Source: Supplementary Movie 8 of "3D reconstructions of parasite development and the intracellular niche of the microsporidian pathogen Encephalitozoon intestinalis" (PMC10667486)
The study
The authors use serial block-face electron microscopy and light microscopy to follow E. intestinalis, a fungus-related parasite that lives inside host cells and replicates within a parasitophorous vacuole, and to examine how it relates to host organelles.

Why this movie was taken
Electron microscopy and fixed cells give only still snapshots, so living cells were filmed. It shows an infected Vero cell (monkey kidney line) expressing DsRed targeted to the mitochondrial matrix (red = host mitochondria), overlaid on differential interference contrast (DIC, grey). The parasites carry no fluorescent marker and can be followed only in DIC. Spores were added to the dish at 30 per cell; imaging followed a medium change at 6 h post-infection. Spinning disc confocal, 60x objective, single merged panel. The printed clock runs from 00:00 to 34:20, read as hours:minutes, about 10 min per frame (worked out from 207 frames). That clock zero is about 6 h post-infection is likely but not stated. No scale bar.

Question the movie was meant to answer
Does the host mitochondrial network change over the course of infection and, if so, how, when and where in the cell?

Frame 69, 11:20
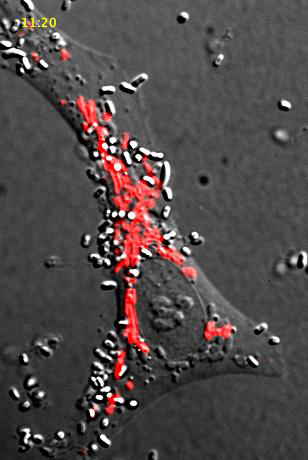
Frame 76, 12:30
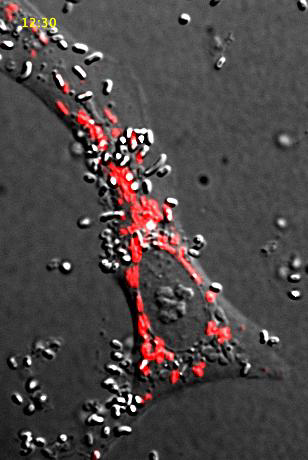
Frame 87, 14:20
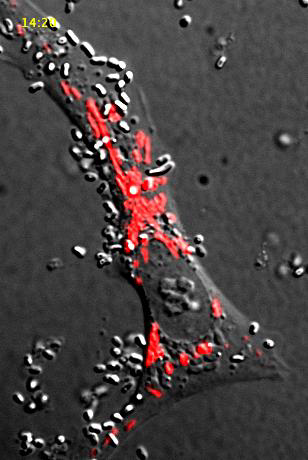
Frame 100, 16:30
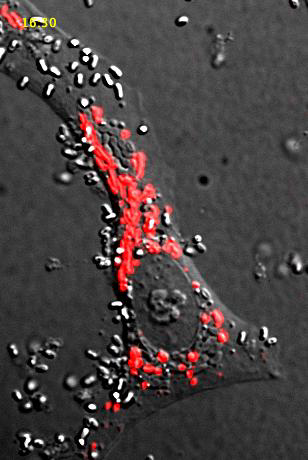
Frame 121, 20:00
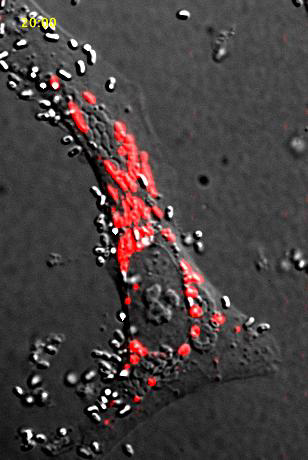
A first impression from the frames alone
Mitochondrial rounding starts next to parasites and spreads hours later to the rest of the cell. Seen: pieces entering the broad-end pole from 12:20 become round and stay so at 14:40-16:30, while the main mass keeps long tubules at 13:40-14:40 and turns to short thick rods by about 20:00. Inference: a dose of light should affect the whole network similarly, so the local start favours a nearby parasite effect or mechanical confinement. However, the long-process parasites lie beside elongated mitochondria at 15:40-16:40, which argues against a simple contact effect.

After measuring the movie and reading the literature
Mitochondria near parasites become round first
In one filmed cell infected with a microsporidian parasite, the few mitochondria lying among the first visible parasites turned into round beads while many elsewhere still looked like rods, a local-then-global change that the authors already report.

What is not tested comes first: no uninfected cell at equal light is available, and this is one cell. The cause of the rounding therefore remains inferred.

At the broad end, below the nucleus, elongated mitochondria line the nuclear rim at frames 48-54. Parasites become recognisable there at about frames 62-68, and by 76-78 the remaining mitochondria are compact beads. Small detached objects at this pole fall from a median aspect ratio of 2.05 at frames 60-65 to about 1.2 by 96-125, and round objects rise from 2% to 47% of the local red area. The same measure registers the elongated state beforehand, so it can see both. Saturation thickens outlines but would not bead one pole only.

I then scored shape against distance to hand-drawn parasite clusters. Objects beside the broad-end cluster are rounder than distant ones in every interval after frame 62 and at three thresholds, for example 1.24 against 1.62 at frames 99-106. Three results temper this. The pole pieces were already a little rounder at frames 50-61. Shape follows object size as closely as distance. And distant objects also become less elongated from frame 62 on. So 'first next to parasites' holds as a difference in degree; 'hours later elsewhere' does not hold cleanly. By eye the main mass keeps rods at frames 82-107 and becomes lumpy by 115-133, but it is too packed to score.

The exception noted by the first reader, rods beside the long-process parasites, is visible but small: detached pieces by that cluster were compact, and the zone comparison is inconsistent between intervals. Movie 9 does not clearly repeat the local start: filaments lie against the cluster for hours, and compact pieces appear only from about frame 120.

The paper already makes the central statement about this movie: localised change near the vacuole, then spread through the network, with onset plotted for 41 cells. Its scheme also draws round mitochondria around a mature vacuole and longer ones elsewhere. Sister species fragment host mitochondria through DRP1, and short mitochondria round fastest when uncoupled, which keeps the isolation rival alive.

The finding is in the source paper. What would still be useful is shape scored against distance, mitochondrial length and contact time in the authors' 41 cells, with uninfected cells filmed at the same light.

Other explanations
1) Isolation and small size (about 45% as a contributor, 25% as the main cause of the local start): as the mass moved across the nucleus (frames 42-66) only short detached pieces stayed at the broad end, and short pieces round more readily. For: aspect ratio tracks object size as well as distance, and the pole pieces were rounder before frame 62. Against: one right-pole piece was long and V-shaped at frames 64-66 (42-48 px) and 27 px at 70-72 beside parasites. 
2) Cell-wide light or culture stress (about 15% as sole cause): far objects decline at the same time and no live control exists. Against: un-illuminated fixed infected cells also fragment. 
3) Saturation and overlap (about 10% for the whole effect): thickens outlines and hides single mitochondria in the mass, but would not bead one pole.

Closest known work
PMC10667486 (source; opened): same movie, same local-then-global statement; nothing of the main claim is left as new. Remaining: a rough distance score in one cell, showing the effect is weak and partly shared by far mitochondria. 
PMC9321008 (opened): E. hellem and E. cuniculi cause DRP1-dependent fragmentation rising over 12-48 h; fixed cells, no local start in the passages read. 
PMC4233961 (opened): mitochondria bind the E. cuniculi vacuole; contact, not shape. 
PMC5762872 (opened): uncoupled mitochondria shorten to spheroids without fission, short ones fastest; CCCP, minutes, no infection. 
PMC11853634 (opening of abstract only): phototoxic pearl-necklace mitochondria, a different form.

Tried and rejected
The first reader's exception, narrowed: by eye straight rods touch the long-process cluster from about frames 84-90 to 115-119, and in the whole upper zone more objects exceed aspect ratio 2 than in the lower band (0.40 v 0.05 at frames 91-95; 0.31 v 0.11 at 101-105). But that zone gap vanishes in other intervals (0.08 v 0.06 at 96-100; 0 v 0 at 106-110), and small detached objects within 14 px of the cluster were compact, 1.29 (n=12), 1.20 (9), 1.18 (12) in frames 88-114 (rods joined to larger blobs are excluded by size). So it is not solid evidence against a contact effect. 
Skeleton width: confounded. Whole-mass aspect ratio: merged blobs. Contraction without fission of the right-pole piece: its area also fell, 552 to 261 px, so not claimed. Movie 9 as a repeat: rejected.

